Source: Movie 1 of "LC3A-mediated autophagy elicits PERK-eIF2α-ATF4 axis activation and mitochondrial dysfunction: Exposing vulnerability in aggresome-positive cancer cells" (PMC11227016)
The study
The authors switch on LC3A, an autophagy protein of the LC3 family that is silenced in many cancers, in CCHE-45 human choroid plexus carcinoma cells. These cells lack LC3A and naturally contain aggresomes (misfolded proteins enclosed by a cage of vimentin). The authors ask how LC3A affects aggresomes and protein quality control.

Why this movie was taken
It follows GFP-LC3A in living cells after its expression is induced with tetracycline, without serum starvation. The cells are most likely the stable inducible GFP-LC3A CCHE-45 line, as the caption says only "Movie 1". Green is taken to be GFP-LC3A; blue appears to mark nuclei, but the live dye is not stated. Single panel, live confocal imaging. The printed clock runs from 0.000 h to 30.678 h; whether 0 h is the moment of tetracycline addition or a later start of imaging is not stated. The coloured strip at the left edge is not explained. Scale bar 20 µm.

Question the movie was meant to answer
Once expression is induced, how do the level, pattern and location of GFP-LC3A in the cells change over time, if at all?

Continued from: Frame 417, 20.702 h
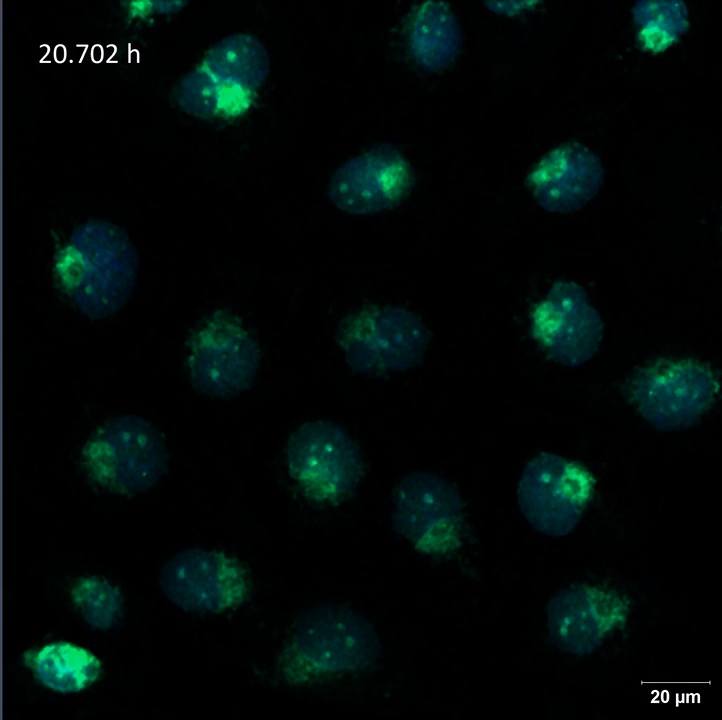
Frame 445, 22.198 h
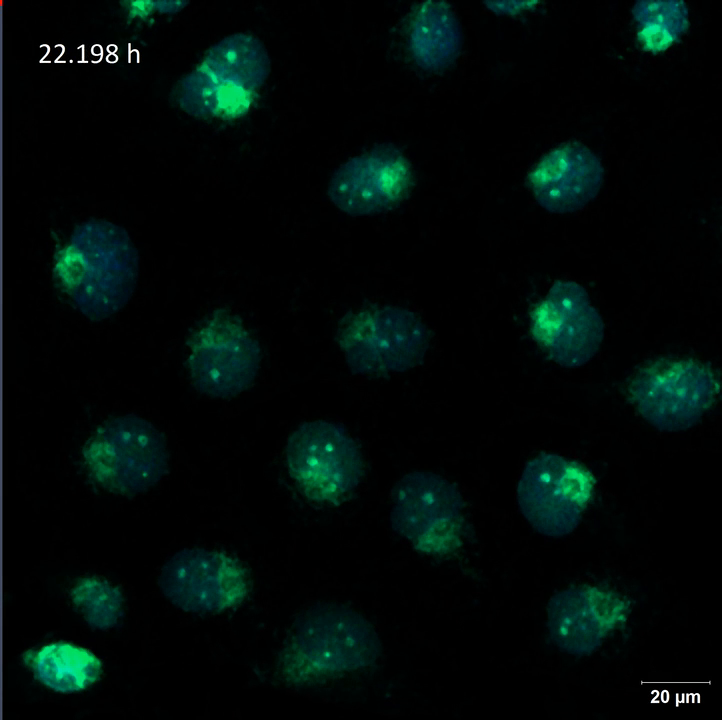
The cells' nuclei again outpace their collars. Over ninety minutes all compartments recover from the dip at 20.7 h, but the round nuclear foci gain more than a quarter and the nucleoplasm a fifth, against about a tenth for the collars. The foci end brighter than at 19.4 h, whereas the collars do not regain that level. If the signal is GFP-LC3A, the nuclear pool is growing slowly while the perinuclear pool is level or shrinking.

Focus may add to the contrast: as the foci sharpen, the dark core in one bright ring and the thin line in the deep nuclear cleft both blur, as if the optical section now favours the foci over the collar's midplane. But a focus shift alone would have to drift the same way for many hours to keep the foci gaining on the collars, so it is not a full explanation.

The foci keep their places, which suits fixed nuclear bodies such as nucleoli, though what makes them fluoresce remains unresolved. The outer cytoplasm stays nearly dark, and no cell divides or breaks down.

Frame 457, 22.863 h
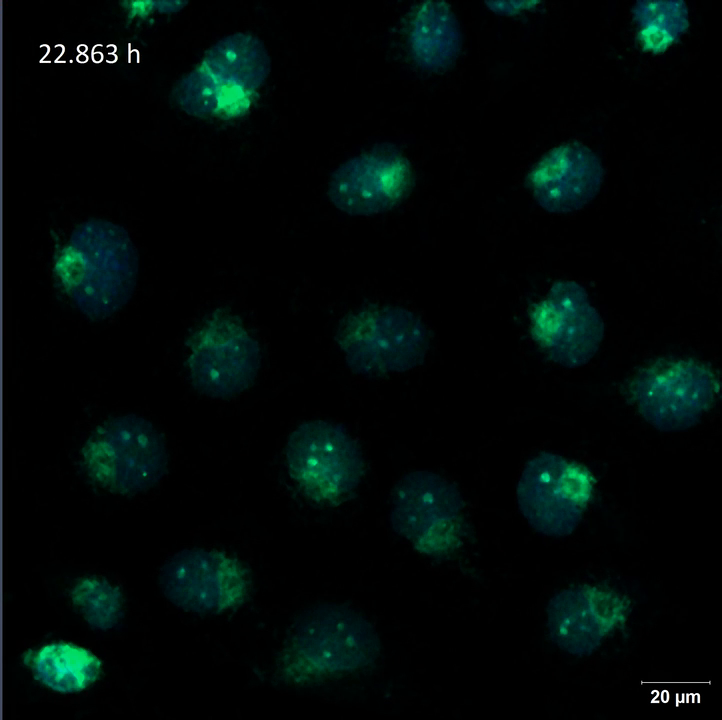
The cells show no real redistribution over these 40 minutes. Collars, nuclear foci and nucleoplasm all end 11 to 14 percent dimmer, in nearly every cell, while the nuclear dye is steady. Such an equal fall fits the channel's usual wavering, so if this is GFP-LC3A, it shows neither clearance of the collar nor loss from the nucleus.

Dark cores become easier to see in several bright rings, and the line in the deep nuclear cleft narrows again. This supports my reading that their blurring at 22.2 h was optical, and that the enclosed bodies had not filled with reporter. The core in one faint collar softens over the same interval, as might happen if cells lie at slightly different heights, though its dim signal makes that uncertain.

The nuclear foci keep their positions and dim with everything else, so they remain fixed structures. The outer cytoplasm remains nearly dark, so the collars are not visibly releasing material into a soluble pool, and the small, heavily loaded cell stays intact.

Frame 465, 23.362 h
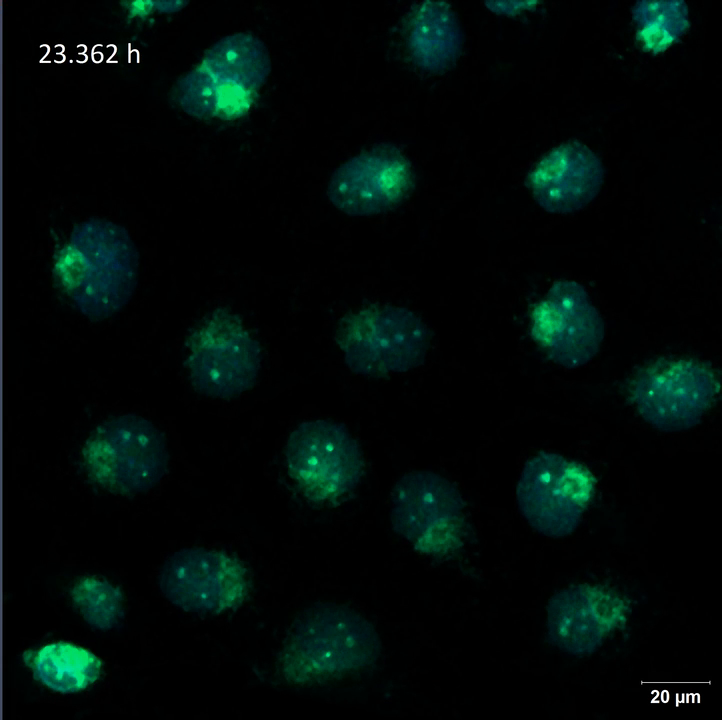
The cells' GFP-channel signal dips and then recovers everywhere over half an hour. Collars end about a tenth brighter, and the nuclear foci and nucleoplasm nearly a fifth brighter, in every cell followed. This largely reverses the shared dip of 22.9 h, so it is mostly detection wavering rather than new capture. The foci are now about nine tenths as bright as the collars, and in a few cells brighter, so the slow shift in balance toward the nuclei continues beneath the wavering.

The enclosed bodies do not change in one common direction. The core inside one bright ring softens, while the collar of another cell, beside an oval nucleus, resolves into a more granular mesh with a clearer dark centre. Opposite changes over the same interval fit cells lying at slightly different heights, as I suggested at 22.9 h, better than reporter entering all the bodies together.

The nuclear foci keep their places and the outer cytoplasm stays nearly dark, so the signal remains confined to its established sites. The small, heavily loaded cell is still intact.

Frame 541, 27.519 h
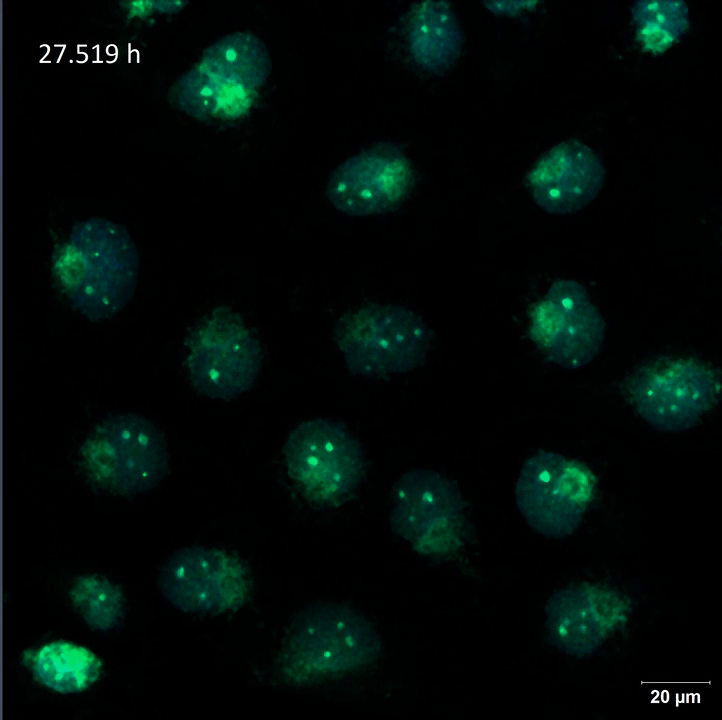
The cells complete a switch in where the signal is strongest. Over four hours most perinuclear collars dim slightly, unevenly, while the round nuclear foci brighten by about a quarter, mostly after about 25 h. The foci now outshine the collars in 14 of 18 cells followed, compared with 3 at 23.4 h. Opposite trends in the same cells rule out bleaching or a general detection change as the whole explanation. If the signal is GFP-LC3A, the collar pool may be shrinking through turnover while some reporter gathers in nuclear bodies; but nothing here shows material passing from collar to nucleus, and staining in other cancer lines found LC3A absent from nucleoli (PMC4574774).

A slow focus drift toward the foci remains an alternative, since the line in the deep nuclear cleft blurs again. Yet one bright ring keeps a clear dark core, so drift may not account for everything. Nucleolar stress or dye binding to nucleolar RNA could also brighten the foci.

The collars thin without dispersing. Their enclosed bodies do not visibly shrink, so reporter loss is not evidence of aggresome clearance, and the outer cytoplasm stays nearly dark.

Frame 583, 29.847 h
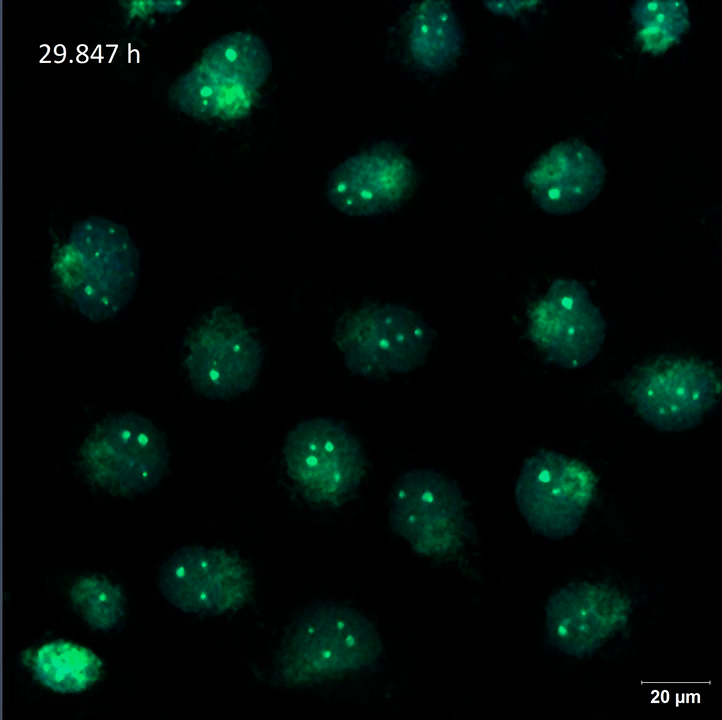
The nuclei gain GFP-channel signal while the perinuclear collars stop falling clearly: over these two hours the round foci and, in many cells, the surrounding nucleoplasm brighten unevenly, with dips along the way, without a matching gain in the nuclear-dye signal. If this is GFP-LC3A, a growing nuclear pool with some retention in nucleoli is possible; gradual dye loss or rising background could add to the shift.

The collars lose definition more than brightness. Their mesh blurs, and even the bright ring whose dark core I cited at 27.5 h against focus drift now softens, so that argument weakens. Drift toward the nucleolar plane would explain sharp foci, blurred collars and part of the apparent collar loss I described then. True loosening of the mesh is possible, but the collars keep their places and the outer cytoplasm stays nearly dark, so nothing shows them dispersing.

The small, heavily loaded cell brightens and its dark gaps fill, probably partly through saturation, but its outline remains intact.

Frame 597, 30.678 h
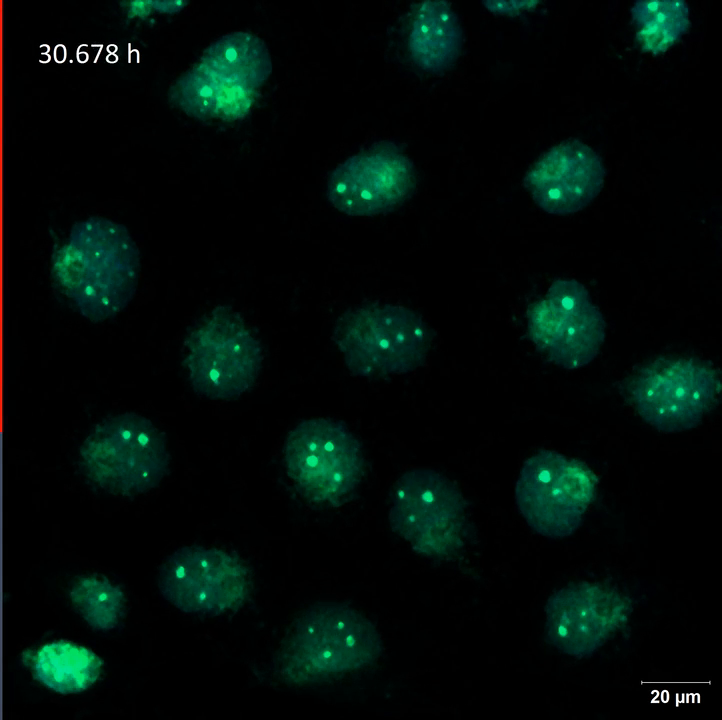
The cells end the record still loading their nuclei: over these 50 minutes the round foci and the nucleoplasm gain another 12 percent in the GFP channel, while the collars rise only slightly. The foci are now about 1.7 times as bright as the collars. Dark cores reappear in several collars, including the ring beside the nucleus with many small foci, but their clarity comes and goes within tens of minutes. That is too fast and reversible for an aggresome filling and emptying, so the mesh blurring at 29.8 h was probably partly optical.

The nuclear foci stay bright whether or not the cores are clear. Drift toward the plane of the foci therefore explains their late brightening less well than I suggested, although thick collars and foci could share a section. A nuclear LC3A pool stays possible, as do dye changes or background.

If the signal is GFP-LC3A, the movie shows early perinuclear capture peaking near 12.5 h, then a slow decline of the collars while the nuclei gain steadily and, after about 25 h, faster. There is no broad cytosolic pool and no visible shrinkage of the enclosed bodies. Whether autophagic turnover contributes to the decline is not resolved.

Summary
These carcinoma cells lack LC3A and naturally gather misfolded proteins into vimentin-caged aggresomes. Induced GFP-LC3A could mark autophagosomes or bind aggregates directly. At 0 h the GFP channel was nearly dark, apart from a haze beside many nuclei. By 0.5 h nearly all cells had built a granular perinuclear collar, often around a dark body in a nuclear notch. This body is probably an aggresome, though vimentin was not labelled. The collars rose fast to about 2.5 h, then slowly to a peak near 12.5 h, with the brightest at the detection limit. They then lost about a third by the end, and their mesh blurred.

The nuclei followed a different course. Faint round foci were recognisable by about 1.3 h and rose throughout, faster after about 25 h, as did the nucleoplasm. Foci climbed from about a quarter of collar brightness at 2.6 h to 0.44 at 14.7 h, 0.9 at 23.4 h and 1.7 at the end, while the nuclear-dye signal fell by more than half from its early peak. Sudden jumps, at 2.6 h and repeatedly from 12.7 h, moved all compartments together with little change in the dye, so they are probably detection changes, not biology. The early haze, dye changes and focus variation limit attribution to LC3A. Where the dark bodies could be followed, none clearly shrank.

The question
The movie answers this partly. The pattern is clear: near absence at 0 h, perinuclear collars by 0.5 h, collars brightest near 12.5 h, then a gradual change of balance until nuclear foci outshine the collars in most cells by 27.5 h. Most cells follow this course with different intensities, without a broad cytosolic pool. If the signal is GFP-LC3A, it first concentrates beside the nucleus and increasingly also in nuclei.

The movie does not prove that aggresomes recruit it, that collar protein moves into nuclei, or that autophagy clears anything. Earlier fixed-cell work in this line does support the location: re-expressed LC3A surrounded aggresomes with LAMP2, and the vimentin cage was often resolved (PMC5556083). Here, aggresome and lysosome markers, GFP-only and uninduced controls, and a known induction time are needed.

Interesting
The nuclear foci keep their places as they brighten. I am confident of the change but not of their identity. Nucleoli are a candidate, but the foci do not sit at consistently dye-poor sites, and in other cancer lines LC3A staining was nuclear but absent from nucleoli (PMC4574774). Light can turn Hoechst-type dyes into green emitters (PMC6392149); this could feed the nucleoplasmic gain but explains compact foci less well. Test with fibrillarin or nucleophosmin labelling, dye-free imaging and photobleaching.

Collar material surrounds dark bodies roughly 2 to 4 µm wide, similar to the 2 to 3 µm aggresomes seen by electron microscopy in this line (PMC5556083). The cores stay darker than their rims, but the contrast fades, from about a quarter of rim brightness at 0.5 h to a little over half after 15 h; entry and overlapping light are both possible, and a vacuole is not excluded. Test with vimentin, p62 and ubiquitin labelling, correlative electron microscopy and a lipidation-deficient GFP-LC3A.

Nuclei barely move and no division is seen in 30 h, which is unusual for a carcinoma line. LC3A might arrest growth, but phototoxicity, dye toxicity or general inertness is equally plausible. The study's Movie 2, whose conditions I do not know, shows many discrete puncta and diffuse nuclear and cytoplasmic signal instead of a fixed collar, so the pattern here need not be general. Test uninduced, dye-free and low-light cultures with viability and cell-cycle reporters.

